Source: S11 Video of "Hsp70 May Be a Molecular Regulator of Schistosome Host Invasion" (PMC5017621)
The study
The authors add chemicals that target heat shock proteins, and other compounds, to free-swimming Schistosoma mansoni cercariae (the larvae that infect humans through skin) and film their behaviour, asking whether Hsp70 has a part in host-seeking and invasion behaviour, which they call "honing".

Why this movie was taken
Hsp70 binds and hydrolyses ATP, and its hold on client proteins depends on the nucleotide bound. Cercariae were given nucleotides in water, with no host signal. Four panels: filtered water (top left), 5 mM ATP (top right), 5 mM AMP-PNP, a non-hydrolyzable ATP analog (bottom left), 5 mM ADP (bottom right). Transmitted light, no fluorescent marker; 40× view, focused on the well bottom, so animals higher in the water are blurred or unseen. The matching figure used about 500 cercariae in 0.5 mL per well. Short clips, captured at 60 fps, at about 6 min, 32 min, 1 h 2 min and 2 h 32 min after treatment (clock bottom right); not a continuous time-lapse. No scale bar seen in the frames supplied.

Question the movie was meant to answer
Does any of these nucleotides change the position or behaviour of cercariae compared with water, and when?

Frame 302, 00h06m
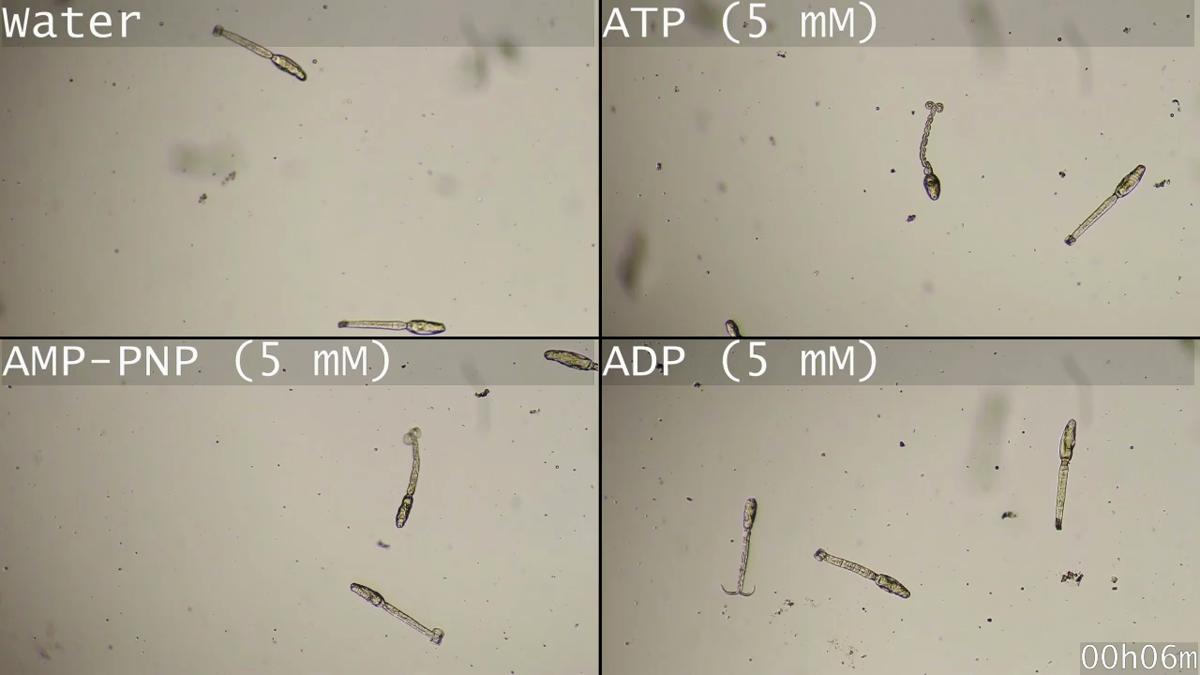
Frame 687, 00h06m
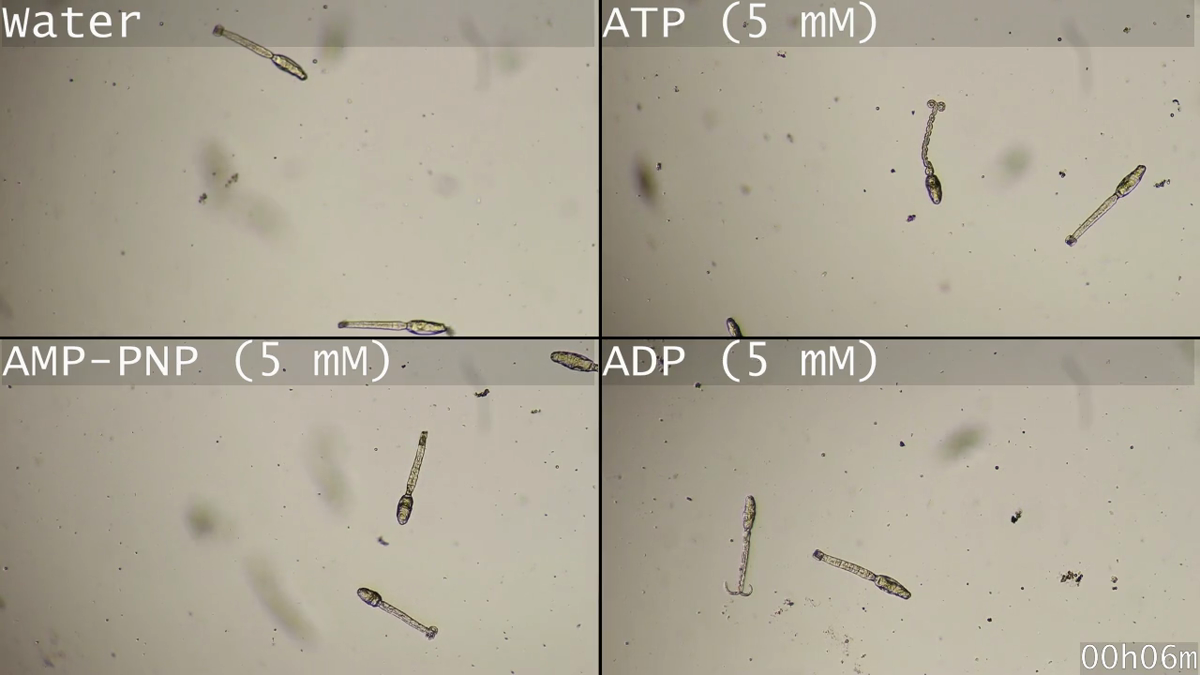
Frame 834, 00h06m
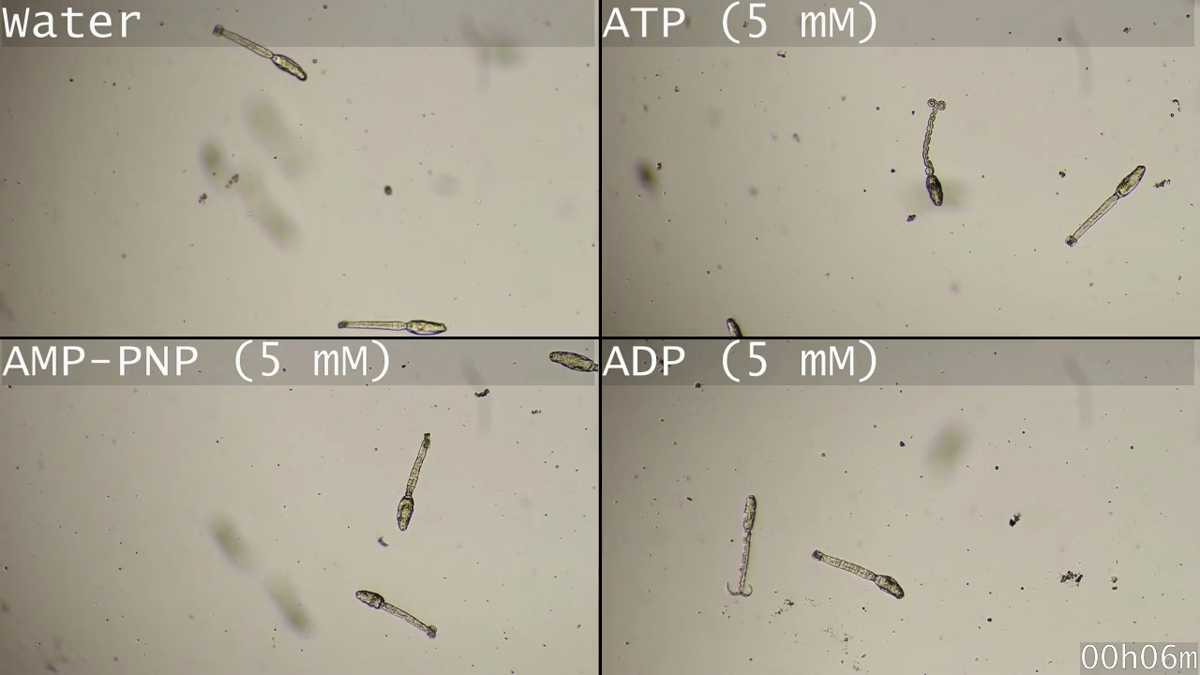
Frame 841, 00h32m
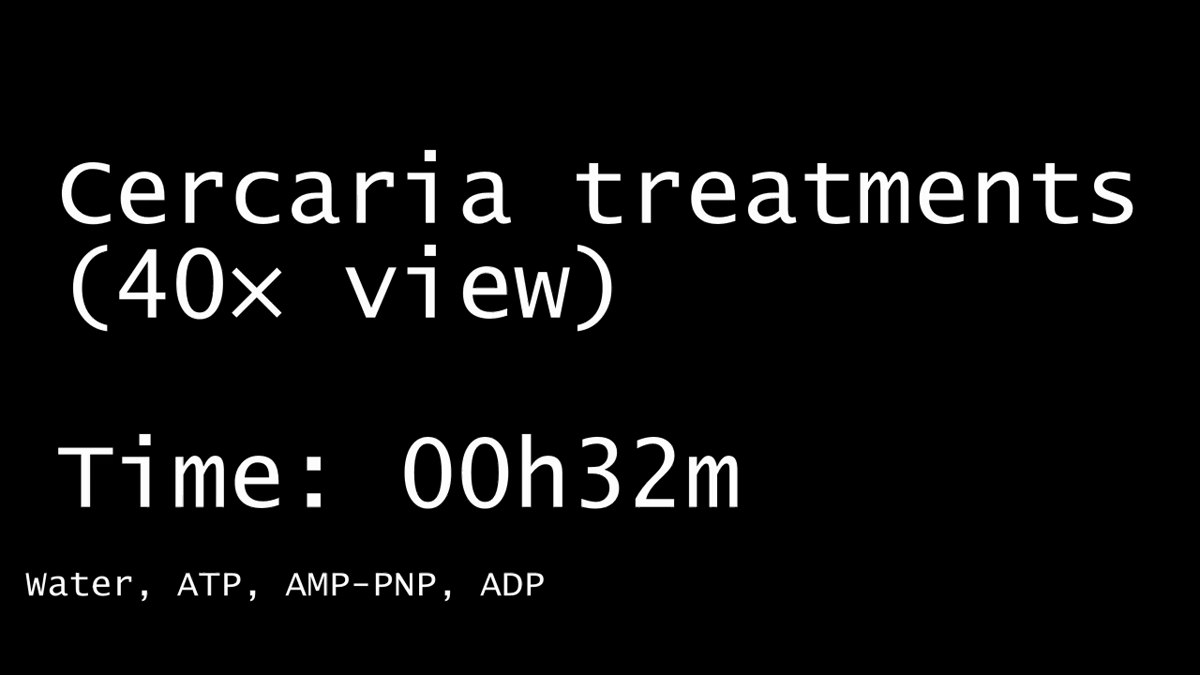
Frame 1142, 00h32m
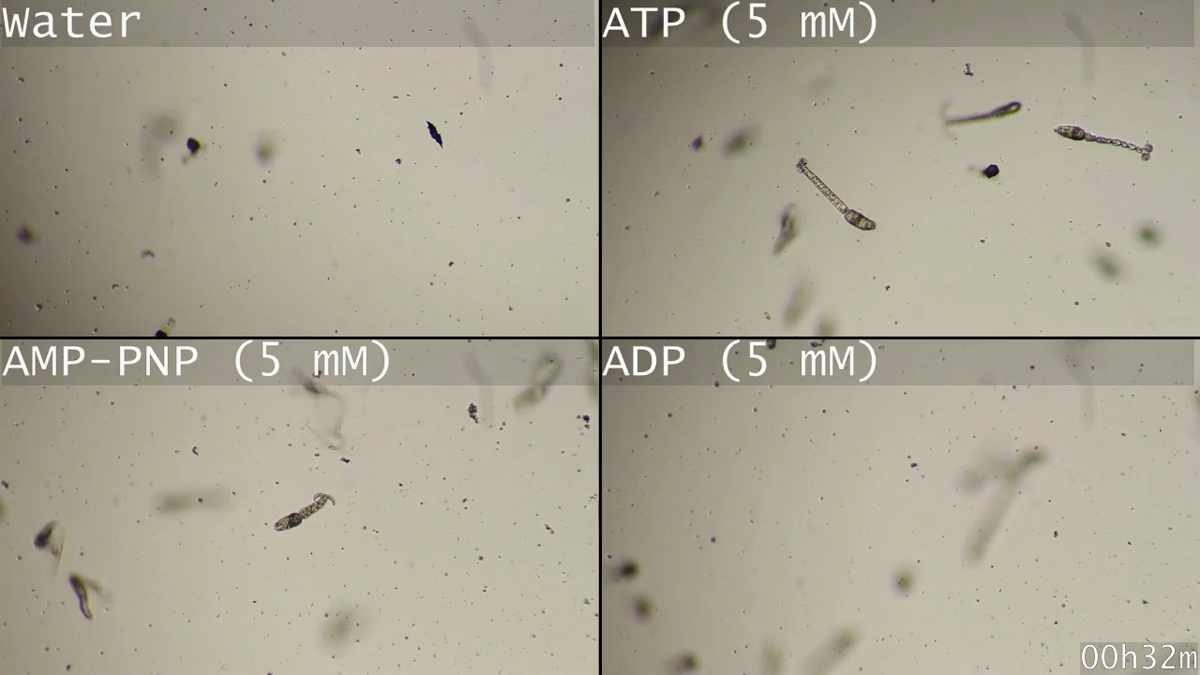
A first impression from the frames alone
The non-hydrolyzable analog acts without a matching ATP effect, so a salt or stability difference must be excluded before Hsp70 is invoked. Seen: ATP bottom larvae stay fairly quiet at every time, whereas AMP-PNP larvae cycle or lash from the first clip. An effect of holding Hsp70 in a triphosphate-bound state is possible, but uptake of charged nucleotides is doubtful. Inference: surface enzymes may remove ATP, or purinergic receptors may distinguish the two. However, a difference already hinted at by 6 min would leave little time to exhaust 5 mM ATP. Established knowledge: AMP-PNP is often sold as a lithium salt and ATP as a sodium salt. The salt used is not stated here, but millimolar lithium could itself alter neuromuscular activity.

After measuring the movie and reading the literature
Stable ATP analog, not ATP, rouses schistosome larvae
In one well, parasite larvae given a non-hydrolyzable copy of ATP contracted more often than larvae given ATP, which the paper already reports as a behavioural effect, but nothing filmed tells an Hsp70 effect from a salt, pH, stability or sampling difference.

No test that could separate salt, stability, receptor or Hsp70 explanations can be run from these movies, and there is one well per treatment. What follows is a statement about larvae in those wells.

Cercariae in water normally hang in the column; when they 'hone' they gather on the bottom and move vigorously. The first reader noted that AMP-PNP seems to cause this while ATP does not, and argued that salt or stability must be excluded before Hsp70 is invoked.

The contrast is visible. Of bottom larvae trackable for at least 5 s, 8 of 9 in AMP-PNP shortened at least twice per clip, against 1 of 8 in ATP, 1 of 6 in ADP and 1 of 3 in water. AMP-PNP also had the most motion in 4 of 4 clips and, at 2h32, more than any water clip in S11 or S1.

Several measurements cut against a strong reading. In S1, 4 of 7 water larvae also cycled at 2 h, and that field held 11.4 sharp objects against 9.5 for AMP-PNP, although its well was larger and held more larvae. Crowding alone is thus not diagnostic. At 6 min only two larvae per well could be compared, and an ADP larva contracted as well, so the early onset is unproved; the argument that ATP had no time to disappear rests on it. ATP was not uniformly quiet: its motion exceeded water in three of four clips. The motion measure passed 11 of 12 positive-control panels, missing lipid at 1 h; object counts fail in clumps.

The paper reports the main split and shows it in Fig 6. Its Fig 5 legend says 10 mM ATP also leads to honing, in a predictive model without data I could find; if true, the split is one of dose or persistence.

The cause is untested. Methods name products but no buffer or counter-ion control. I recall A2647 as a lithium salt; no tool confirmed it. Schistosomula and adults hydrolyze external ATP, but I found no rate for cercariae. AMP-PNP does not open wild-type P2X2, which disfavours a simple P2X route without excluding schistosome P2X. The Hsp70 reading needs entry of a charged nucleotide and lacks specificity. Sampling remains a serious rival.

Verdict: the late difference is present and already published; the early claim is underpowered; the caution is reasonable, absent from the paper and undecided. Replicated wells of sodium-form AMP-PNP, LiCl, NaCl and pH-matched water would separate salt from nucleotide; replenished or 10 mM ATP would test stability.

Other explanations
A. Sampling, well or ageing difference (about 22%). For: 1 well, 1 field per time; water ranges 0-5.3 sharp objects in S11 and 3.1-11.4 in S1; 4 of 7 S1 water larvae cycle at 2 h. Against: AMP-PNP has the highest motion in 4 of 4 clips.

B. Stable analog persists while surface enzymes remove ATP (about 18%). For: live schistosomula and adults hydrolyze ATP; SmATPDase1 Km 0.4 mM. Against: 2.5 micromoles per well is unlikely to be exhausted by 6 min (though the 6 min effect is itself unproved); no cercarial rate found; enzyme needs Ca/Mg and favours alkaline pH.

C. P2X or another surface receptor preferring AMP-PNP (about 8%). For: S. mansoni has a P2X receptor (cited; original not read). Against: AMP-PNP does not activate wild-type P2X2; schistosome pharmacology unread.

D. Hsp70 held in a triphosphate state, the authors' model (about 7%). For: PES also produces settling and high motion; the authors report honing with 115-7c. Against: needs uptake of a charged nucleotide; AMP-PNP can bind many ATPases; 5 mM ATP fails; MKT-077 and VER-155008 do not cause honing.

E. Something else (about 5%).

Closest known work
Nearest: PMC5017621 (source, opened): same wells, same ATP/AMP-PNP split, attributed to Hsp70. What is left as new is only the untested confound argument, the per-larva counts, and the weakness of the 6 min onset.
PMC3970803 (opened): schistosomula and adults hydrolyze external ATP by SmATPDase1; I found no AMP-PNP or cercarial behaviour in the passages read.
PMC2633282 (opened): cites a cloned S. mansoni P2X receptor; no schistosome behaviour in passages read.
PMC11063903 (opened): AMP-PNP inactive on wild-type P2X2 in yeast; not schistosome.
PMC5071895 (opened): PKC activator PMA raises somule motility about 4-fold at 2 h; different stage and compound.
PMC9495596 (abstract only): putative neuropeptides alter cercarial behaviour; different agents.
Searches for lithium or AMP-PNP in cercariae found nothing beyond the source; open PMC only.

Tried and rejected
ATP-specific slow relaxation: rejected; water in S1 and in S11 at 2h32 shows 3-7 s episodes.
Firm onset at 6 min: rejected; 2 larvae per well, and an ADP larva also shortens.
Bottom crowding as proof of an effect: rejected; S1 water at 2 h reaches 11.4 sharp objects, with the caveat of a larger well and more larvae.
Motion per in-focus area: not used as the main measure, because it explodes when few larvae are sharp.
A check returned nothing; rerun on sampled frames.
Confirmation of the A2647 salt form: sought and not found.
Tracking limit: no water, AMP-PNP or ADP larva at 32 min met the tracking criteria, so that time adds only ATP larvae to the per-larva count.

